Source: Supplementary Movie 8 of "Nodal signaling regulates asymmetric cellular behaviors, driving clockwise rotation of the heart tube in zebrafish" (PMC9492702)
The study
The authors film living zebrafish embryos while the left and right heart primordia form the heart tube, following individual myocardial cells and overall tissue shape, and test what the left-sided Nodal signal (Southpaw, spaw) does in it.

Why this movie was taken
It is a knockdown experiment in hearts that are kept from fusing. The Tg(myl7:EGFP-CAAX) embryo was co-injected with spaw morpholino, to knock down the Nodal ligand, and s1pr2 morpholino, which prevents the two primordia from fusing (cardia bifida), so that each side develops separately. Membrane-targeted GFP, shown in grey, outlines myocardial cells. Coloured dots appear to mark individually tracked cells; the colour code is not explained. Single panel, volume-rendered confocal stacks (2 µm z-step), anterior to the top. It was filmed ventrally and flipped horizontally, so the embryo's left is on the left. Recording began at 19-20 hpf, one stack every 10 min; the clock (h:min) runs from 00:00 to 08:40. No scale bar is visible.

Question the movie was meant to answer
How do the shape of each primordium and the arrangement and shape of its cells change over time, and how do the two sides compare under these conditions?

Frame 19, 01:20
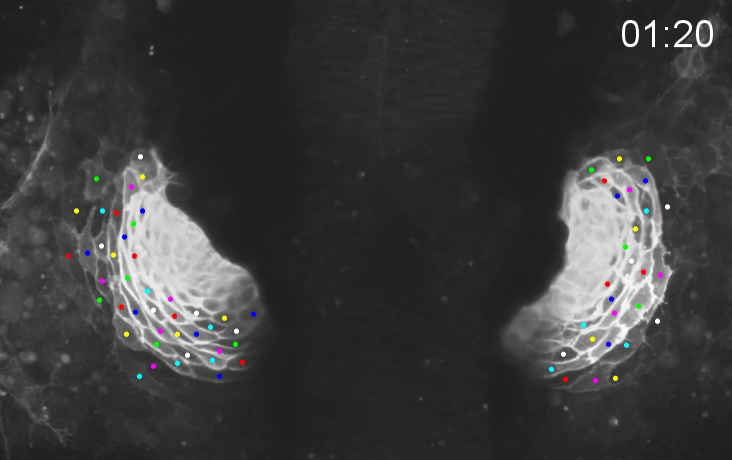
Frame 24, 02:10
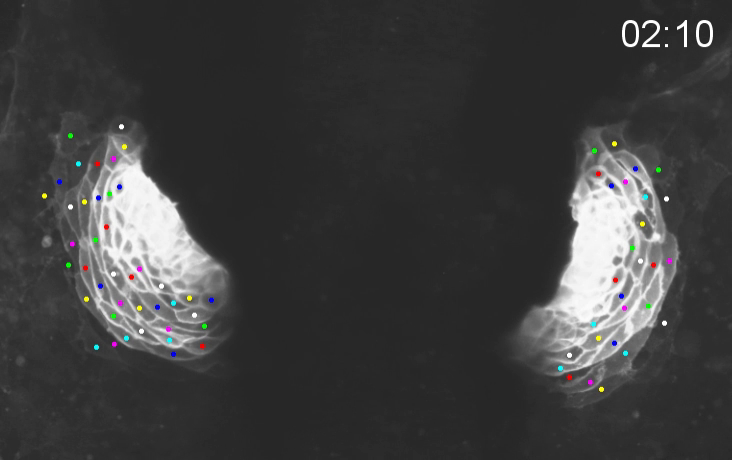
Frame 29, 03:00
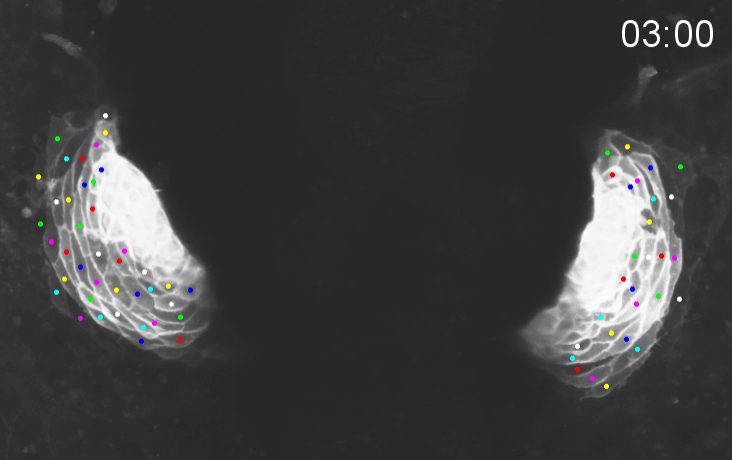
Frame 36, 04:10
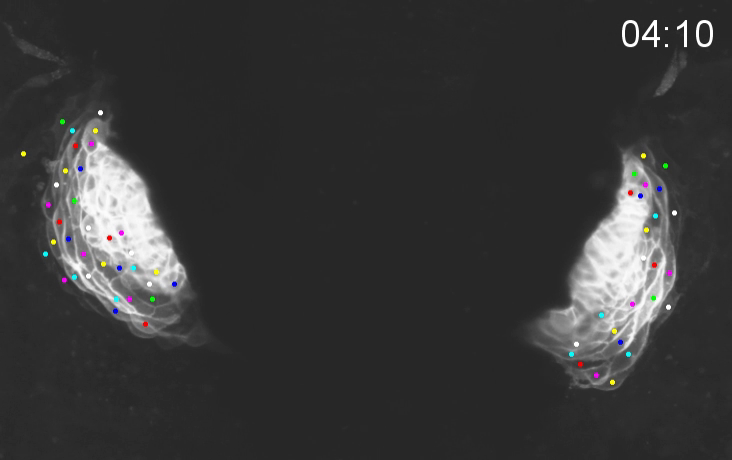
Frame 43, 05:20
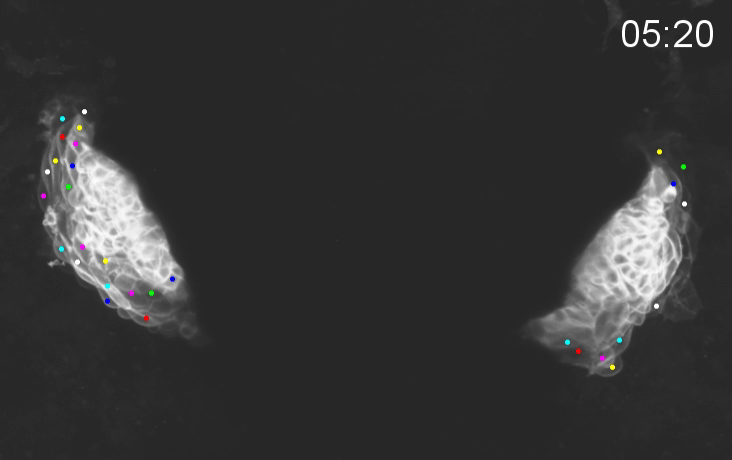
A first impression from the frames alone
Tracked border cells end up inside the footprint of the compact mass while still tracked. At 03:00 a few tracked left cells sit on or just outside the edge of the bright compact mass. By 04:10-04:40 the edge has passed them, and one marker lies well inside the mass before it ends. This is firmer evidence than lost markers alone, because the cell was still being followed when the mass reached it. Two processes fit: the compact epithelium rolls over these cells and they lie beneath it, or they join the mass by changing from elongated to small and polygonal. The second would be cell recruitment, not folding, and would change the conclusion that each side rolls up alone.

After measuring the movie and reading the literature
Heart tissue edge advances over tracked neighbouring cells
In one fish embryo with two separate heart halves and reduced Nodal signal, the bright compact part of the left half came to lie across four bordering cells while the authors were still tracking them; two overlapping layers is the likelier reading, but depth was not seen.

The deciding test, depth of the marked cells, cannot be run on a rendered projection. What can be tested is whether the edge of the compact left mass passes cells that are still tracked.

It does for 4 of 11 left markers between frames 29 and 39 (white-left, white-middle, red, cyan); magenta is already inside and sinks deeper, 3 are not reached, 2 read inside only after a display step, and 1 could not be measured. On a second line, the edge relative to magenta goes from -8 px (f24) to +25 px (f39), with the largest step, 10 px, at f34>35. The display was rescaled at f31>32 and f39>40 and saturated before f32, but the crossings finish between those steps.

Two processes were offered. Overlap is the better fit, at about 55%. In both cells cropped for this, pale rounded profiles appear across dark band cells; one of the two is a passed cell (by eye). The lower yellow cell keeps its far junction 18 to 15 px from the marker (r 0.88-0.94), unlike a cell rounding up. However, the bright front never passes that cell, and the same test failed on white-left, so tip retention is measured in none of the four passed cells. Mass texture next to magenta mostly moves with it: that excludes rigid sliding and leaves rolling or bulging at the rim. Recruitment remains possible, about 25%; my shape measurement could not decide. A tissue jerk at 03:50-04:00, seen as a reversal in left marker motion, may explain part of it.

Repetition is weak. The right side gave no clean crossing in 14 markers, with many failed lines. The three other movies opened are dorsal views; Movie 6 shows left markers over bright tissue rising from 7 to 15 of 31 and then falling to 6 of 28, which is not the same test. Movies 1 and 7 were only looked at.

The paper prints a frame of the event without comment. Its plots, including Supplementary Fig. 10, measure cell arrays to 4 h and not the mass edge. It describes ventral involution in normal hearts and warns about 2D projection. The nearest opened review describes right-side involution. What is left is one embryo in which an unfused, Nodal-depleted left primordium may fold over its own border cells. Whether Nodal loss or bifida matters is untested. A practical point is that covering may contribute to marker loss after 04:00 on this side; that too is inferred.

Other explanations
A. Recruitment: border cells become small and polygonal and join the mass, about 25%. FOR: mass texture co-moves with the magenta marker; white-left at f36-39 sits on the edge of a rounded outline; the paper says inner cells shorten earlier than peripheral ones. AGAINST: yellow keeps its junction, the advance is abrupt. The shape measurement gave no consistent change and had no positive control, so it does not count against recruitment.
B. Tissue jerk or tilt changes the projection at 03:50-04:00, about 18%. FOR: many left markers reverse in x (about -4 at f33>34, then +3 to +7 at f34>35); right markers shift -2 px in median. AGAINST: the edge was already advancing from f27-30 and the two sides do not shift as one rigid field. It can act together with overlap.
C. Display contrast alone, about 2%: the crossings complete within f32-39 without a display step. It does affect the apparent edge at f29-32.
D. Manual markers drifting off their cells after outlines are lost: cannot be excluded, mainly for magenta; tracking was manual.

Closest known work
Nearest opened: PMC8230053 (review, passages): right-side involution of the cardiac disc during tube formation, citing Rohr et al. 2008 (not opened). Same: the myocardial sheet folds so that one part lies over another. Differs: fused heart, right side.
PMC9492702 (source, passages): same movie; ventral involution hides right cells in normal hearts. Differs: no statement on layer overlap in unfused primordia.
PMC10651176 (opened, passages): myocardium forms a contiguous second dorsal layer late in fusion, also in PI3K-inhibited embryos. Same: stacked layers. Differs: fixed sections, earlier stage, different perturbation.
PMC3554567 (opened): only cites Rohr 2008 in the text found. PMC3724881 and PMC10560569: abstract openings only.
Left as new, if overlap is right: the edge crossing four tracked cells in one unfused, Nodal-depleted left primordium.

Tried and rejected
Watershed shape of marked cells: noisy, implausible sizes, no positive control; undecided. Brightness at markers: rises for border cells (red 0.59 to 0.99) and is flat for a band marker (0.58, 0.55), but cannot separate layers. Marker counts in the bright zone of this movie: 3 to 5 on the left at f30-39, no rise, because the threshold follows saturation. Fixed-threshold fronts: distorted by the f31>32 step, not passed for lower yellow. White-left landmark: match lost, not a test. Right-side edge: no clean crossing, with many failed lines.

